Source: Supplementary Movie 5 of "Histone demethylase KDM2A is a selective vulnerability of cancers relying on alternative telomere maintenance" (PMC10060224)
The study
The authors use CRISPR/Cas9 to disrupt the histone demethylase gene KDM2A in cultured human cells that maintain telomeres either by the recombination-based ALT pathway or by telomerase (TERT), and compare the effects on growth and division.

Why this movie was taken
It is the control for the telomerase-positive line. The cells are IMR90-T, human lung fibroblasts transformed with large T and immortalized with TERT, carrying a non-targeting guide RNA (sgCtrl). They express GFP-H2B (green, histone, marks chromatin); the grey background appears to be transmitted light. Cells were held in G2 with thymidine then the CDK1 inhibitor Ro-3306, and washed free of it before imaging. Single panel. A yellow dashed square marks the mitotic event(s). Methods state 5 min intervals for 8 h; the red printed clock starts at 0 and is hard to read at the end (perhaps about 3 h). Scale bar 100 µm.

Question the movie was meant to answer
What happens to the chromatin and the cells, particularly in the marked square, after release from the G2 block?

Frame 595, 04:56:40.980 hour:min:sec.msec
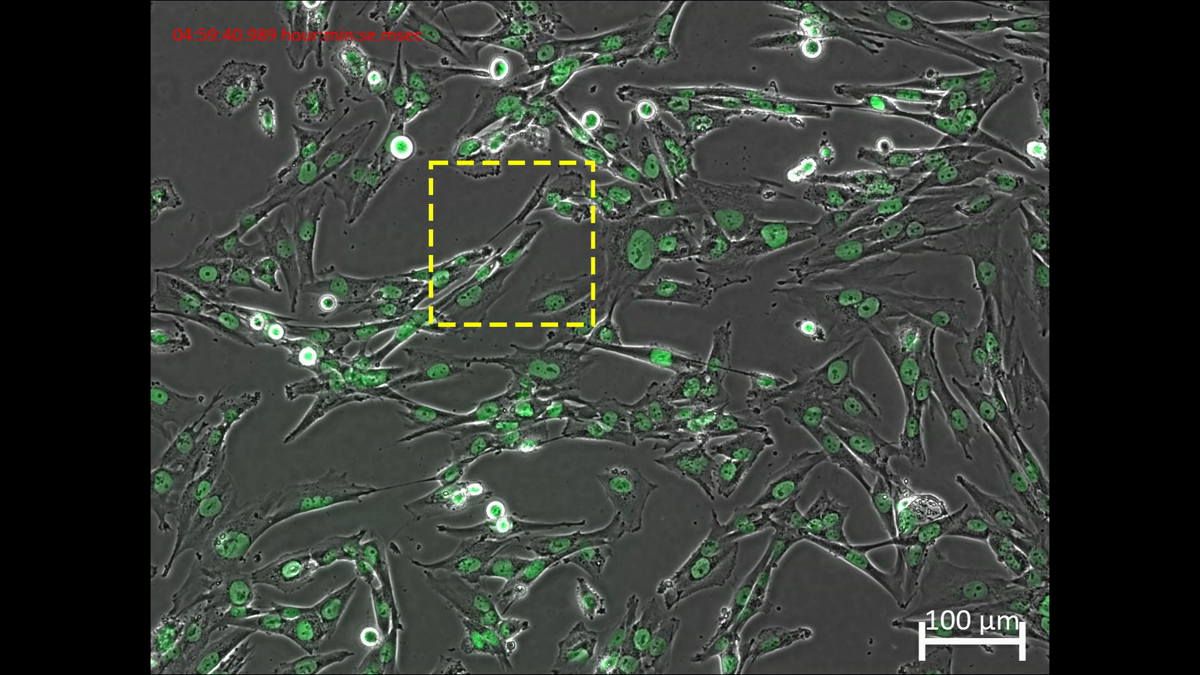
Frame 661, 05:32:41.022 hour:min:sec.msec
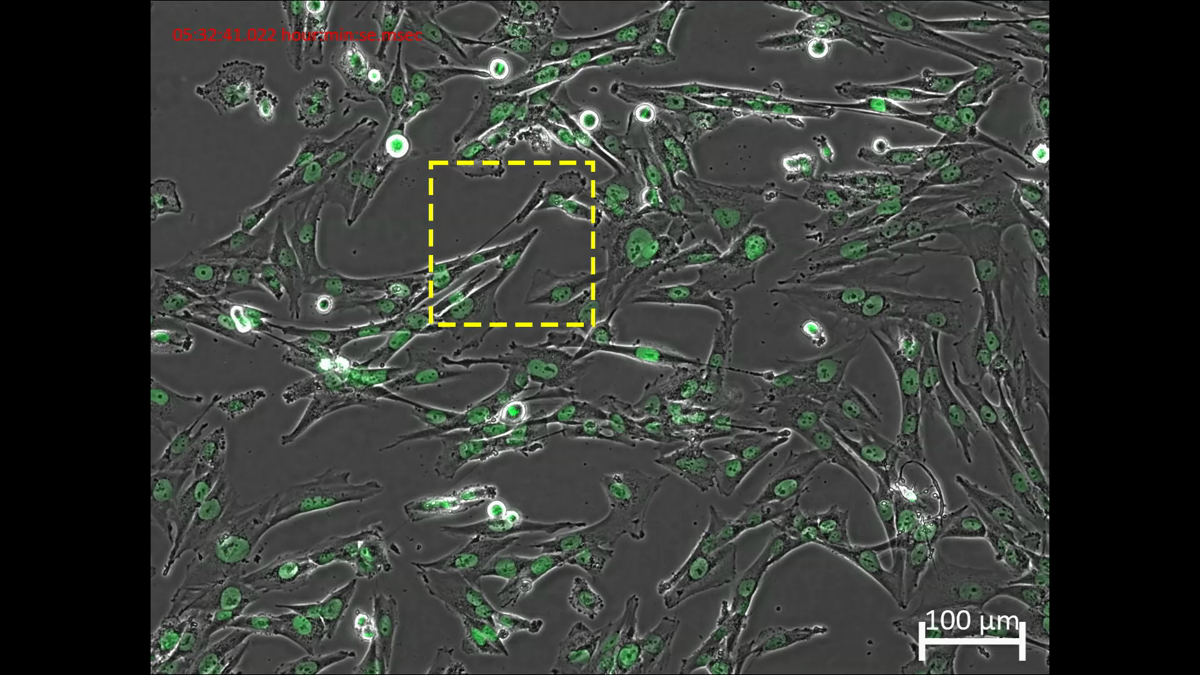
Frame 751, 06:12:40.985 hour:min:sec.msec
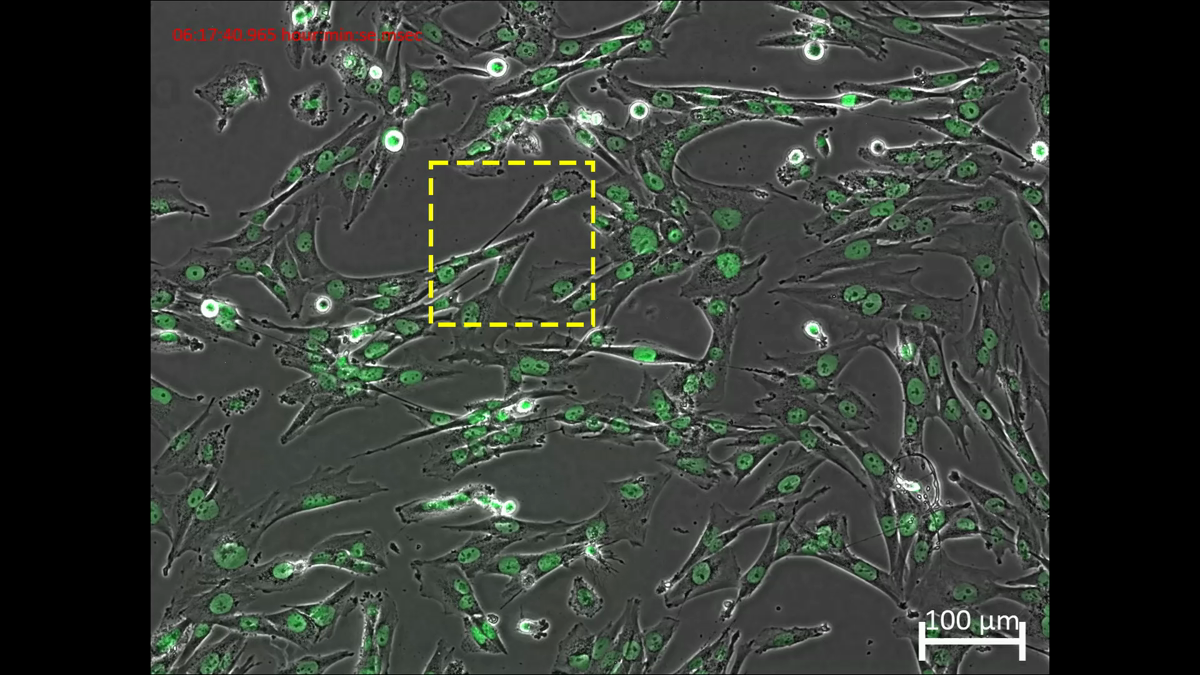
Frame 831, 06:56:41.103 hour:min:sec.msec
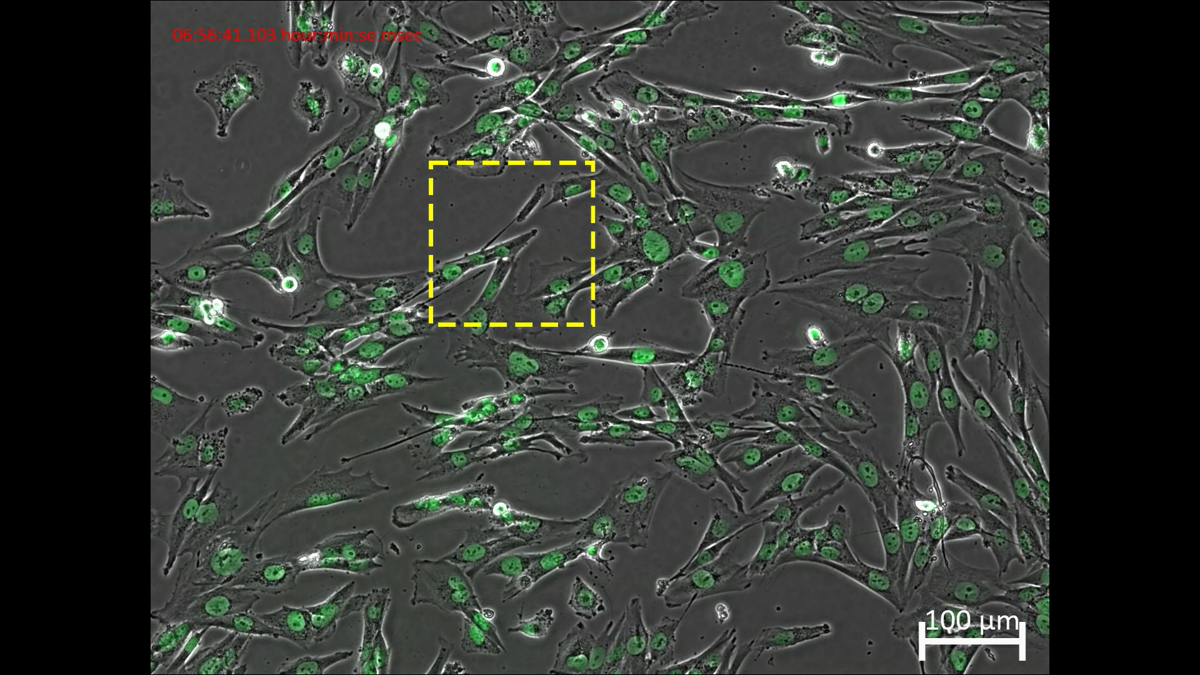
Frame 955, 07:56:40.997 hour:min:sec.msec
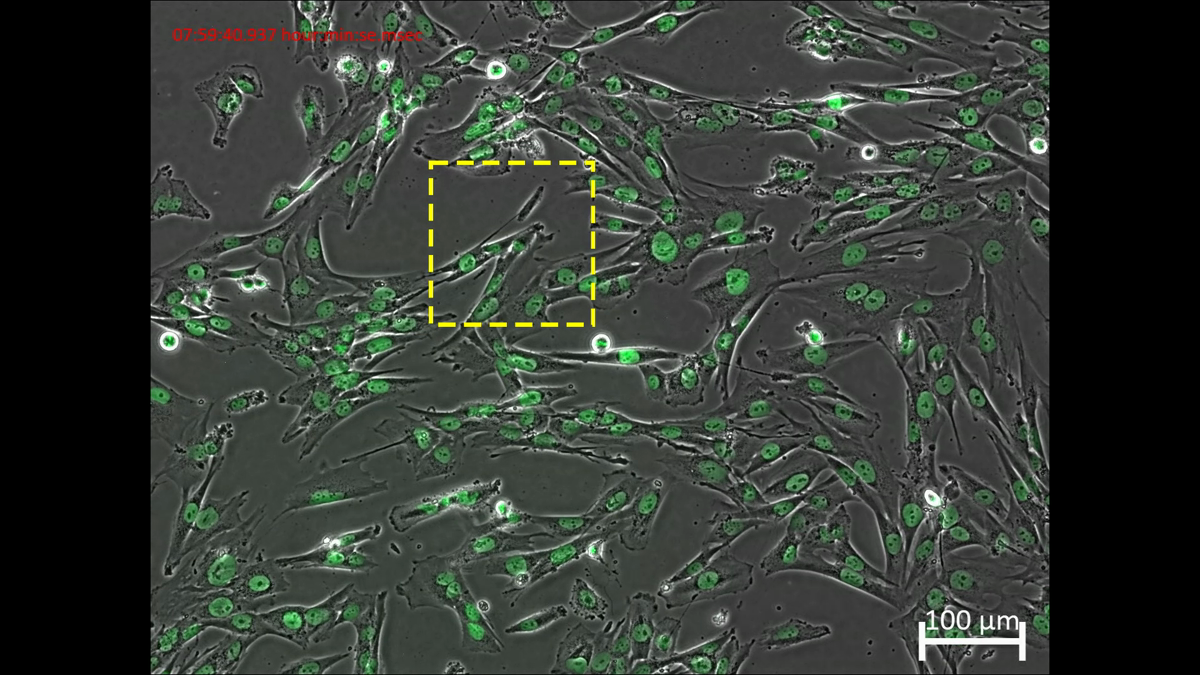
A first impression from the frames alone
Two rounded cells with compact chromatin appear to merge into one larger sphere, which later breaks into about three lobes. Seen: two touching spheres, each with its own compact H2B mass, come to share one outline. They then form a single sphere larger than either, with one H2B mass. About an hour later it becomes a blebbed cluster of roughly three lobes that re-spread. Established: two mitotic cells in one cytoplasm would bring extra centrosomes, which often give multipolar spindles. Inference: this may be fusion of mitotic cells, or of sisters whose furrow or bridge reopened, followed by multipolar exit. That would create polyploidy or aneuploidy in cells lacking p53 function, without KDM2A loss. Sphere overlap or severe blebbing remain alternatives.

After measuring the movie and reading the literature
Two rounded cells merge, then divide untidily
In one event in a control culture of immortal human lung cells, two neighbouring rounded cells with condensed chromatin appear to flow together into one sphere of about their combined volume, which about an hour later split irregularly and ended as two adjacent nuclei; whether they were unrelated cells or reconnected sisters is not settled.

The decisive tests are missing: no membrane dye, second colour or lineage before clock zero. The one chromatin test I could run did not show doubling: the merged sphere had 0.63 of the partners' summed green and 1.1 times the brighter partner, though the phase halo clips it.

The shapes are nonetheless as the first reader described, in one event. In the control telomerase line, two neighbouring rounded cells, each with a compact H2B mass, touch at frames 625-643. They share a dumbbell outline at 649-661, become oval, and are one sphere by about 691-703. One cell simply leaving focus fits poorly: the parents measure 15.0 and 15.2 px and the product 18.3 px, about 0.9 of their summed volume and 1.8-2.0 times one parent. The H2B masses converge as the neck widens.

Both partners are round and separate, about 28 px apart, in the first image, and stay separate for over five hours, with a third cell near or against them for part of that time. They are not daughters of a division in the movie. Early, where clipping is low, one holds about half the H2B of the other, which does not fit equal sisters; later, with clipping, the ratio is 0.77. Against fusion of strangers, the merged sphere is of ordinary size for the field.

One similar event occurs in Movie 6, the KDM2A-depleted telomerase line: two small rounded cells join within about two images into a sphere that divides about 13 images later. Its size and green equal one typical mitotic cell, and a faint contour may link the partners at the start, so reopened sisters fit at least as well. In the same movie a just-divided pair draws back together, showing that sister re-merging happens in this line. That makes two mergers in six movies. None was clear in four ALT movies, but the detectors missed one of the two known events and cells at risk were not counted.

The ending was overstated. The sphere breaks into two or three lobes at 811-841, but only two H2B masses are resolved and the last images show two adjacent nuclei. Multipolar division, polyploidy and aneuploidy are untested.

I did not find it reported in the text passages, Supplementary Figure 10 or the reviewer file. Main Figure 5, on ALT#1 cells, was not opened. Rare spontaneous fusion followed by abnormal division is known in cancer cells (PMC6721694). What might be new is only fusion between cells already rounded with condensed chromatin, from one event. It supports no rate, no cause and no KDM2A effect.

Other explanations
1. Reopened sisters, or two lobes of one cell, divided or separated before imaging: about 30%. For: A and B are small and the merged sphere has ordinary size (18.3 px against field median 18.1) and an undoubled green signal. In Movie 6 a faint contour seems to link the partners early, and the fused sphere has about one mitotic cell's size and green (22-23 px against about 22.5; 6,500-8,100 against median 7,700), so that case fits this rival at least as well. Against in Movie 5: no bridge visible at frames 1-31, early H2B about 1:2, long separation. Reversal of a recent mitotic exit after CDK1-inhibitor washout is recalled from memory only; my search found no paper to test it.
2. Overlap, or one sphere leaving focus: about 12%. For: H2B total near one cell. Against: near-additive volume and a continuous neck.
3. Engulfment: about 8%. No inner cell or vacuole is seen, but the halo hides the interior.
4. For the exit only: blebbing or dying rather than division, about 30%. Two nuclei at the end favour exit.

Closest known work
PMC6721694 (opened, fusion passages) is nearest: live imaging of cancer cell pairs; spontaneous fusion about 0.2% and 0.4%, rising to 6.7% and 4.1% after heat shock; fused cells more often divide multipolarly. Same: live pairwise fusion, then abnormal division. Differs: heated MGC-803 and MCF-7 cells; the passages I read do not describe fusion between already rounded cells with condensed chromatin. What is left as new is only that setting, in 1 event here.
PMC3208627 (abstract only): p53 loss raises multipolar mitosis in tetraploid cells.
PMC7281535 (abstract only): spontaneous fusion tetraploidizes immortalized myoblasts.
PMC4926360 (abstract only): melanoma-fibroblast spontaneous fusion.

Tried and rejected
Daughters of a division within the movie: rejected by tracing both to frame 1. Held or spliced frames: frames are held, but the merger spans about ten real images. Larger whole-image changes at 229 and at 619-625 precede the joined outline. H2B addition in Movie 5: did not support doubling, unreliable through clipping. Automatic tracks of A, B and C in a check swapped cells and were discarded. In a check, frames 115 and 133 of the Movie 6 green series picked the neighbouring cell and were excluded. Looser detector: 14 candidates, mostly neighbours, blebbing or dividing pairs, plus the two mergers. Movie 6 frames 235-319: a just-divided pair drawing back together, so sister re-merging does occur in this line and counts in favour of rival 1. Two candidates in Movie 3 near frame 253 were not followed.

